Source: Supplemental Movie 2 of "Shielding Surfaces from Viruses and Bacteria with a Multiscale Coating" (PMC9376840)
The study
The authors make a sprayable water-repellent coating for steel (a polymer layer topped with fluorinated silica nanoparticles) and use confocal microscopy to compare how bacteria behave at coated and uncoated surfaces.

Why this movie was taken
It is the uncoated control, bare stainless steel 316L; a separate movie shows the coated steel. A droplet of log-phase E. coli JM109 carrying a GFP plasmid was kept on the steel and imaged live by confocal laser scanning microscopy with a 20x water-dipping lens. Green is GFP in the bacteria. Purple is most likely the substrate surface, imaged by reflected 488 nm laser light; bacteria over bright purple areas can look pale or cyan. Single panel, one field. The number at lower left runs from 0 to 15 and has no printed unit; the paper describes a 15 min sequence, so it is taken as minutes. About 30 frames, so roughly 0.5 min apart (inferred). Scale bar 20 µm.

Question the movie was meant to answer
How do the bacteria behave at the bare steel surface over time, in number, position and movement?

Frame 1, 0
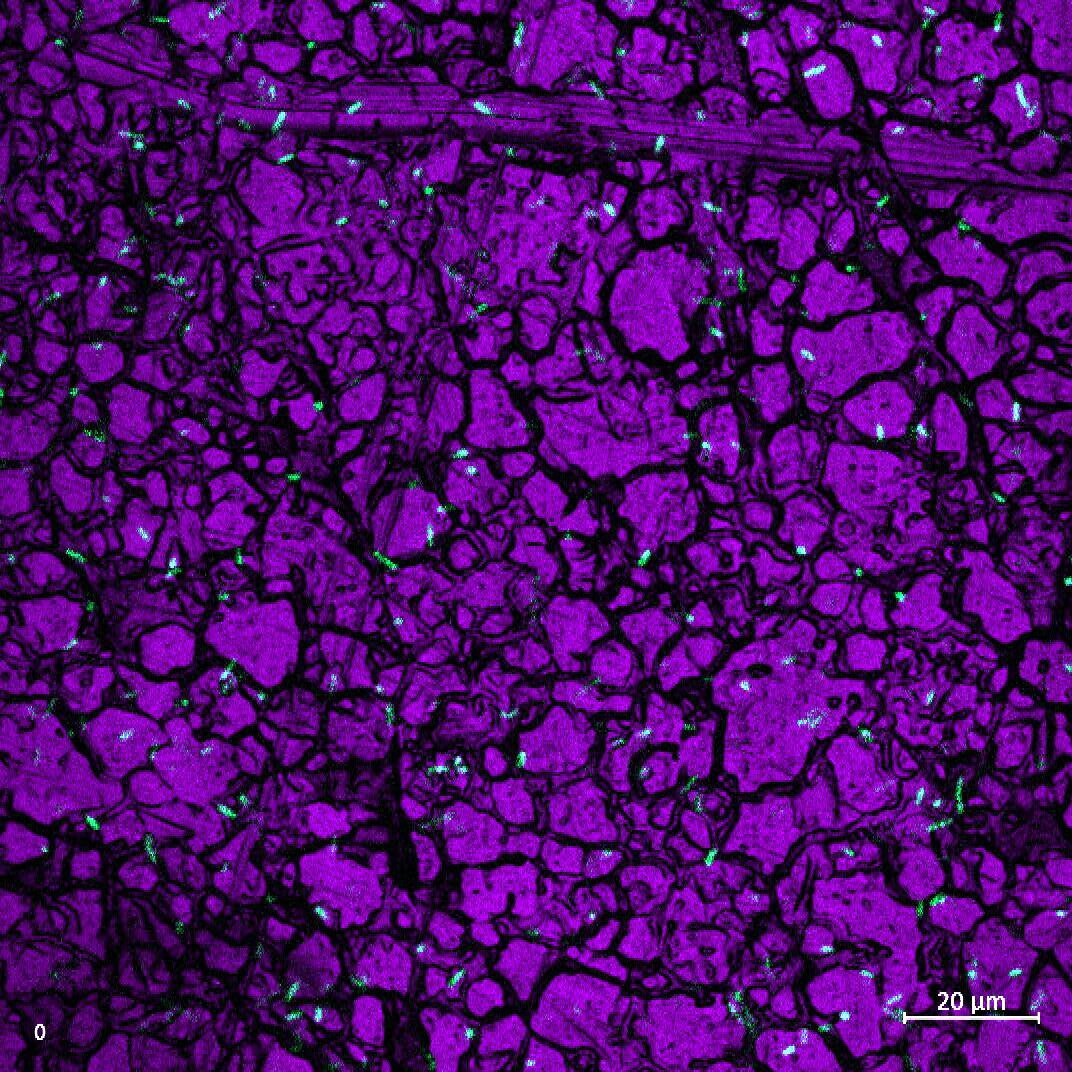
Single GFP-expressing E. coli cells already lie scattered across the bare steel at clock 0, about 190 of them in view, in an early stage of colonisation with no microcolonies or biofilm. The rods are roughly 2-3 µm long, as expected for log-phase cells, and mostly sit alone or in loose twos and threes. They occupy both the flat faces of the metal grains and the grooves between them, with no obvious preference yet.

Motile E. coli reach a surface by swimming, but JM109 is flagellated yet almost non-motile: in other work it moved near a surface like a Brownian particle and adhered by passive settling (PMC8755817). These cells therefore probably arrive mainly by settling and diffusion. A cell is first held weakly and reversibly, then more firmly as its surface molecules and appendages make contact. Uncoated steel lets the droplet touch the metal directly, so nothing keeps cells from that contact. The movie tests whether cells accumulate, stay put or leave. Over 15 min, a large rise in number would point to arrival from the liquid, since even fast-growing E. coli needs about 20 min to double.

The cells seem to differ in how firmly they are held. Some are compact, sharp rods, probably still during the scan, while others are speckled or smeared, probably because they wobbled or drifted as the laser passed, though lying slightly out of focus could also weaken them. One frame cannot separate attached cells from passing ones; that needs cells to hold their positions in later frames.

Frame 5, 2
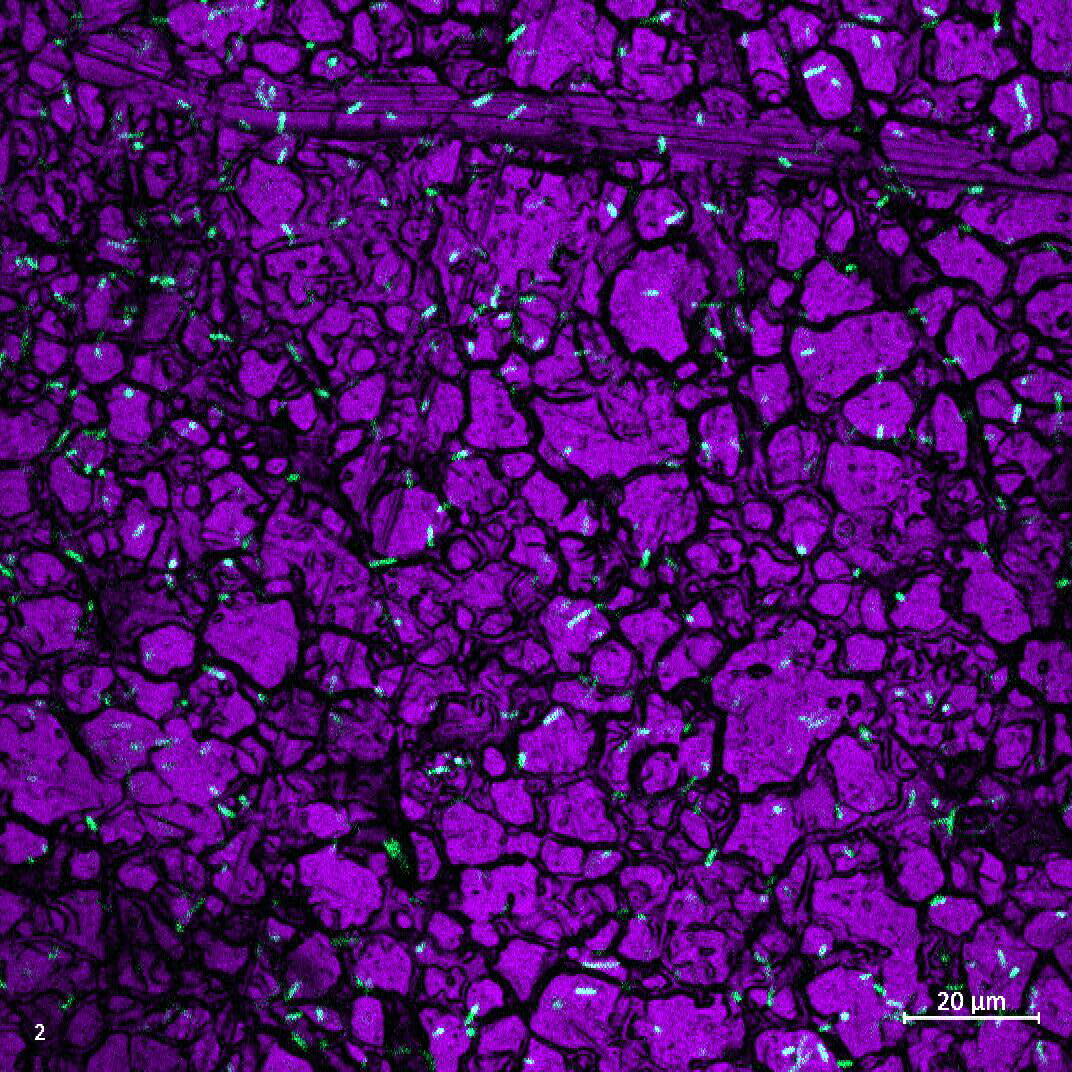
The bare steel is collecting E. coli from the droplet faster than it loses them. Many rods keep the same spots from clock 0, including those along the scratch, so they are attached, while new cells appear on grain faces and in grooves. Several bright rods now lie on flat grains that were empty, and a loose group has formed near the lower edge. Two minutes is far too short for growth to explain this. The steel texture stays equally sharp, so a focus shift is unlikely.

Attachment is still partly loose. One rod on the scratch and another in a groove have swung to new angles in place, as expected if a cell is held near one point and turned by Brownian motion or its flagella. A compact cell on the large grain disappeared early, whereas a speckled one beside it stayed throughout. A sharp outline therefore does not guarantee firm attachment, and speckling can mean a held cell that wobbles.

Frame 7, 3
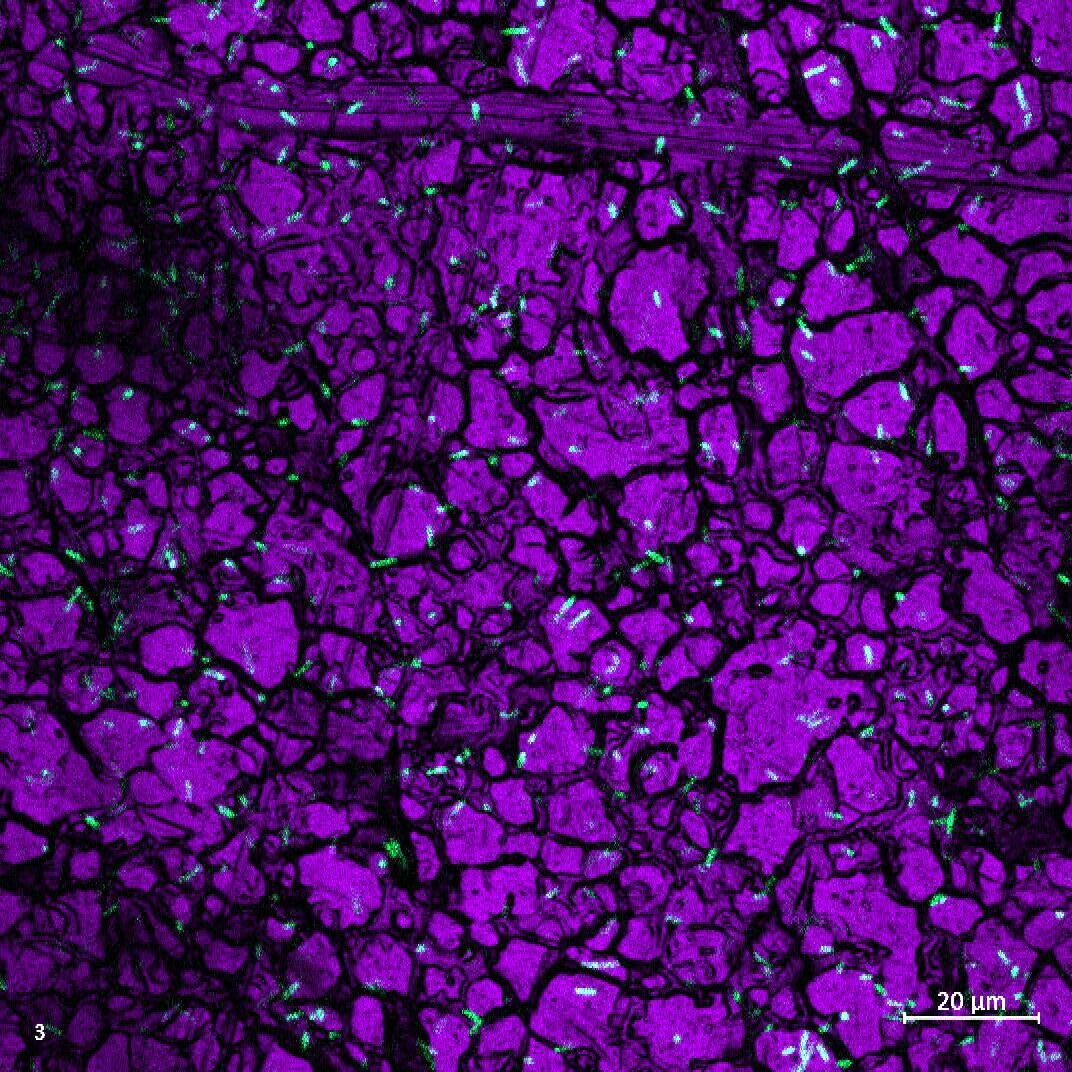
The attached E. coli population keeps growing on the steel, while many other cells come and go around it. The number in view rises by about a tenth in this minute, slower than the jump before clock 2, and the apparent pause in the last half minute coincides with local shading. Pairs on flat grains near the top and bottom edges keep their positions and angles, as cells held at more than one point would. Other rods swing about a nearly fixed position, including one on the large round grain and two on the scratch, which fits a single flexible tether.

One grain near the centre now carries two parallel rods where there was one sharp rod beside a faint smear. The second probably settled there from the liquid or stopped wobbling; division within a minute is unlikely. Just below the large round grain, an unusually long, faint cell has also arrived and lies at a very different angle in successive scans, so it is still swinging. Elsewhere, one cell lay sharply on a small grain only briefly before going, the clearest sign of reversible contact.

The apparent thinning of cells left of the scratch is not evidence of detachment, because the steel reflection dims there abruptly, and the GFP of cells under the patch dims with it, suggesting local shading or defocus.

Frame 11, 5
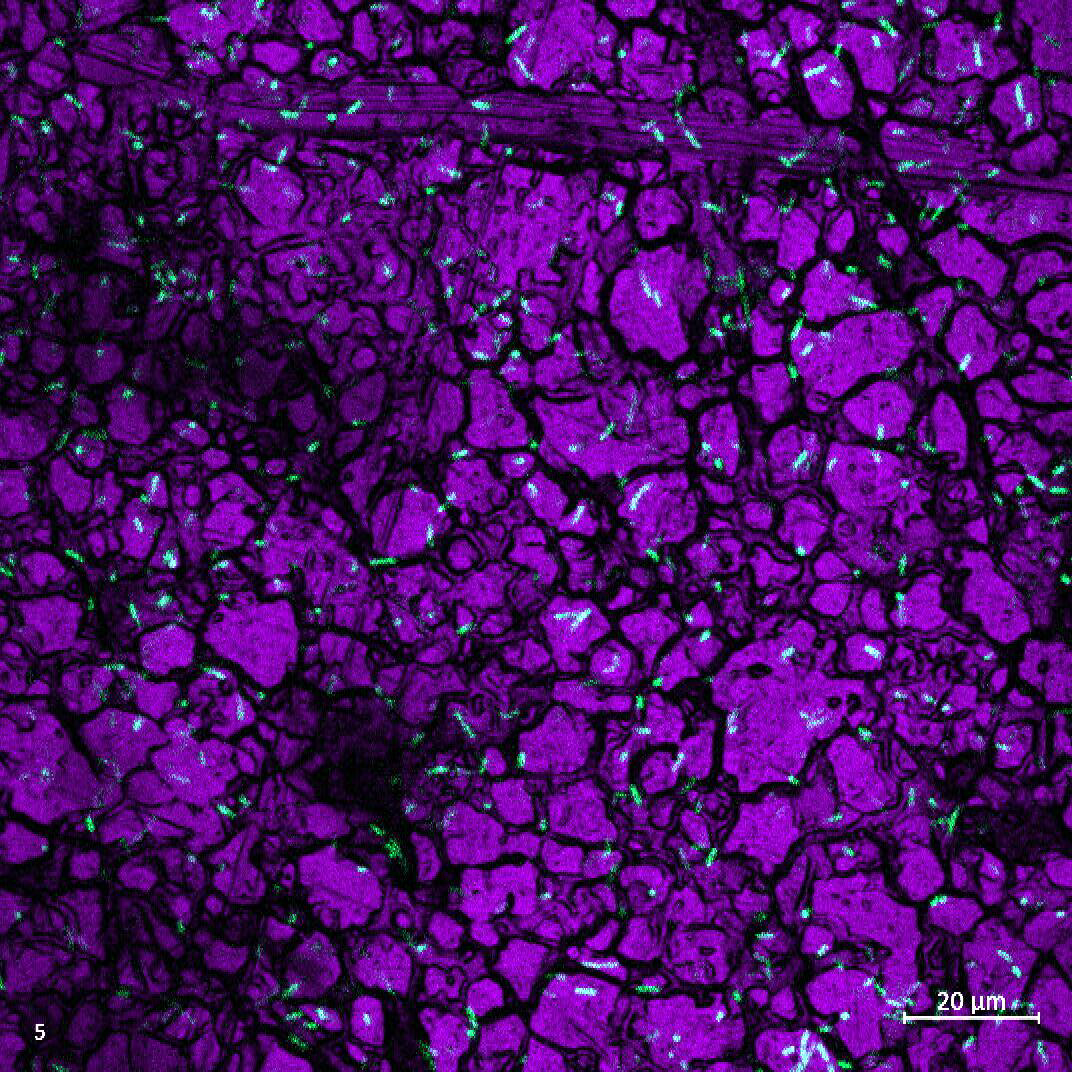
The bare steel keeps recruiting E. coli from the liquid, gaining close to a fifth more visible cells over these two minutes because landings outpace departures. Sharp rods have appeared on several grains right of centre that lacked them. In the rougher area left of centre, cells that were only smears have given way to compact rods, as expected if drifting or wobbling bacteria were caught. Other visits fail: a rod at the edge of a large grain there came and went within about a minute.

The two parallel rods near the centre now form a V, nearly touching at one end. One has pivoted while both stayed on the grain, which fits two separate cells, each free to turn about a single contact. The rod on the large round grain, which swung before, has now kept one angle for two minutes, so it has probably gained a second contact. The long cell below that grain now shows as a thin, straight rod about 8 µm long, roughly three times the usual length, so it is probably a filamentous cell. A rod on the scratch and one right of centre have likewise turned in place, while the pairs near the top and bottom edges remain fixed.

The dimmed patch on the left has shrunk and shifted, and cells show again where the reflection partly recovered, so shading, not detachment, hid them. The new dark patch below needs the same caution.

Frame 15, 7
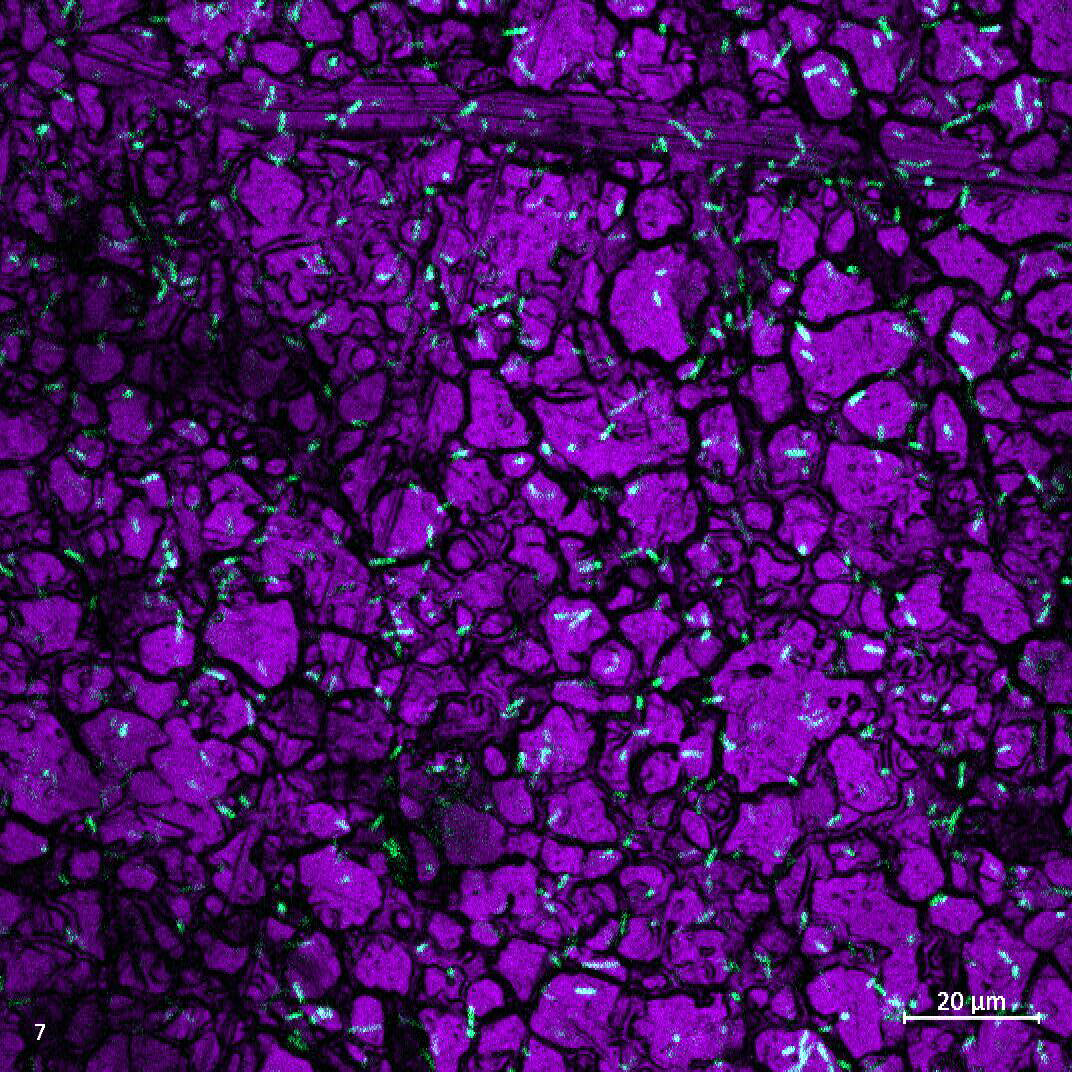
The steel continues to gain E. coli at a steady pace of about 30 cells a minute, through many brief landings of which some last. Newcomers include a loose cluster on small grains left of the central V pair, wobbling rods on the flat grain below it, and a cell joining a rod in a groove above and to its right. With cells accumulating at a steady rate and at new sites, arrival remains a better explanation than division.

Attachment strength still varies. The V has held its shape for two minutes, so its pivoting cell may have gained a second contact; the pair near the bottom edge also stays fixed. The filamentous cell below the large round grain has meanwhile turned by tens of degrees about one region, as a cell held at a single point would. A rod on a small grain above the V shifted, then left, as a weakly held cell would. On the large grain beside it, a long rod about 5 µm long was replaced within half a minute by a compact spot that then persisted. That could be the same cell tipped up on one pole, but a different, shorter cell that settled there fits equally well. Other rods, including one on the scratch, still pivot.

The dark patch at lower left has largely recovered its reflection, so it too was shading.

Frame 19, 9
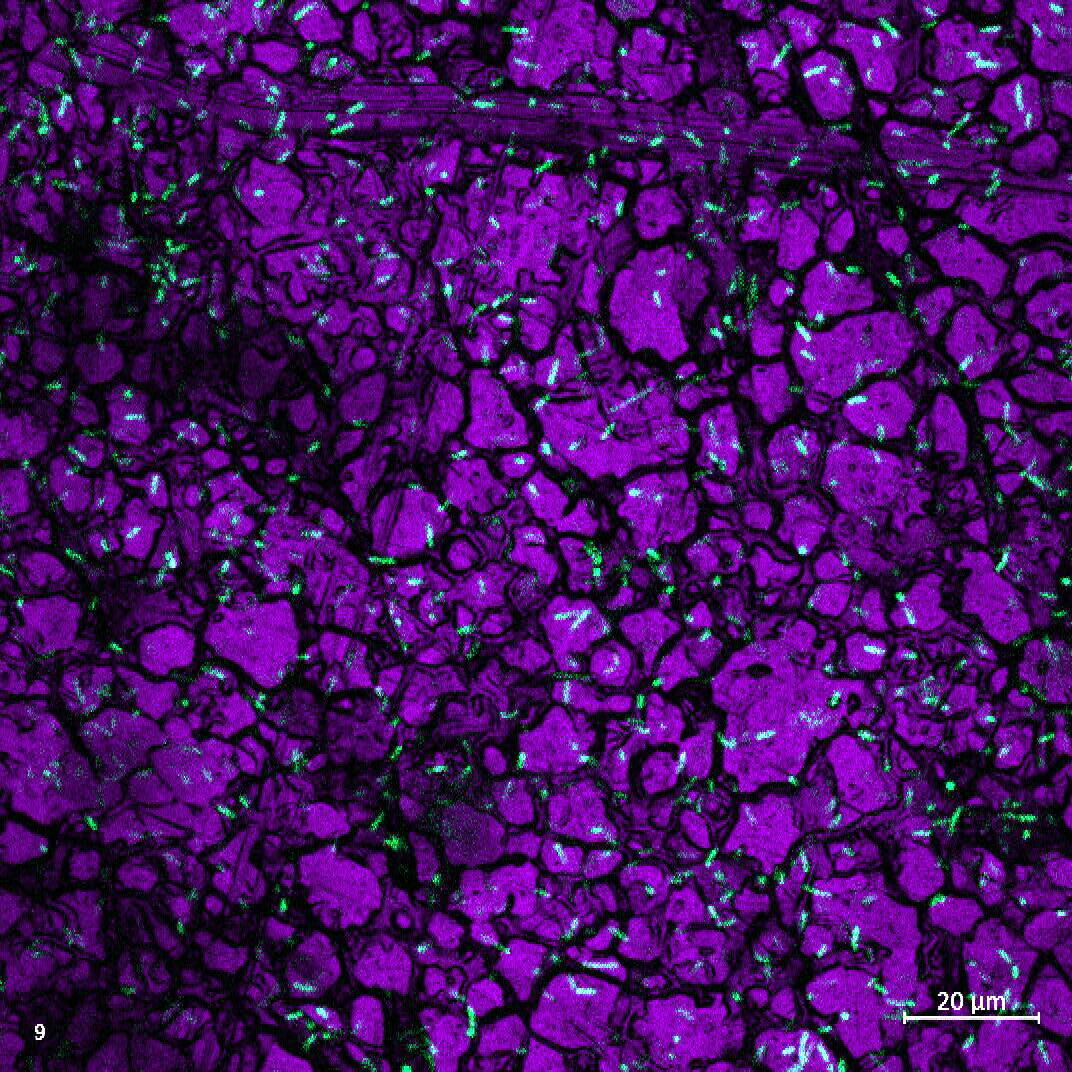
The steel's E. coli population grows by about a fifth in these two minutes, so firmly held cells accumulate steadily beneath a heavy traffic of visitors. Several rods land on the large grain and flat faces right of and below centre, while the narrow grain at right and the small grain beside it each lose a rod, and the compact rods in the rougher area left of centre have gone. A sharp cell also lay on the large grain at upper right in one scan only, too briefly to have made more than weak contact.

Time already spent at a spot predicts staying. So far, roughly five in six newly seen cells are missing from their spot half a minute later, whereas more than nine in ten of those present for three scans remain. In other bacteria, adhesion strengthens within minutes as several tethers, each reversible, share the load (PMC5491521), and the same is plausible here.

Landing does not fix a cell at once. A newcomer above centre settled, then swung to nearly the opposite tilt while staying in place, and another rod on a grain right of centre also turned about its spot. A single flexible contact probably holds each of them. The filamentous cell, by contrast, has stopped turning and keeps one angle.

The V pair, the pairs near the top and bottom edges and the compact cell all hold position, strengthening the case for firm anchorage. The loose cluster in the dim upper-left area also persists, its rods reorienting without visible spread, so it is more likely local crowding than a growing microcolony.

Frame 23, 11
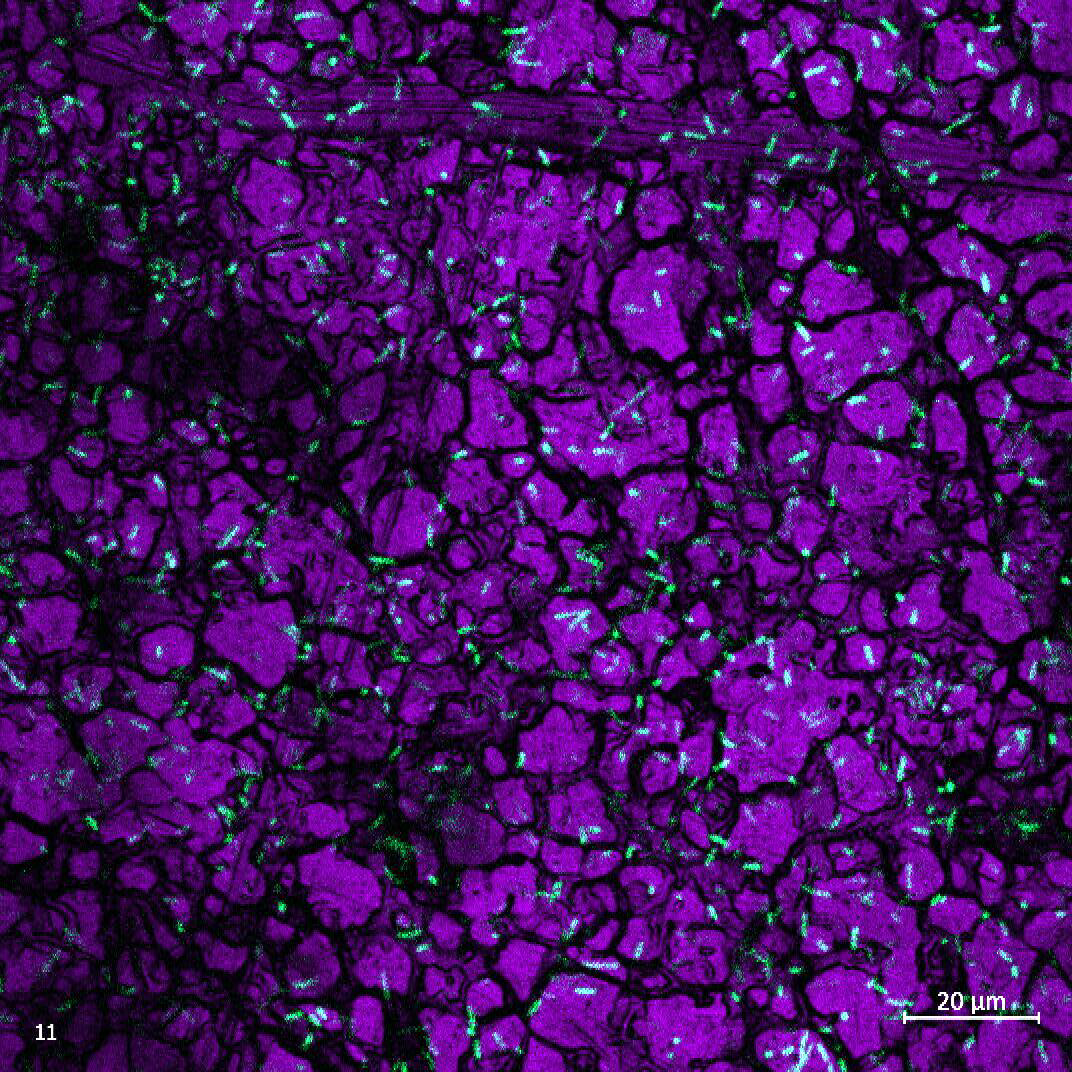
The steel is still gaining attached E. coli, and in a few places arrivals are beginning to crowd. More cells now occupy the large grain right of and below centre, several rods have settled on the grains at far right, and a sharp rod has landed on the broad flat grain above centre. A speckled third cell has appeared beside the V pair. The V itself kept its shape throughout, so this looks like recruitment rather than division.

Loss continues too: a bright rod just above that broad grain has gone. The pair near the bottom edge does not take part in this exchange. Both rods still lie where they have lain since clock 2, at the same angles, so a lasting anchored group persists while looser cells come and go.

Right of the V, a rod has turned from lying across its small grain to nearly perpendicular, consistent with a single flexible contact. In the dark groove at lower left, the signal has spread into a curved smear, probably from wobbling or tethered cells, although depth below focus could contribute.

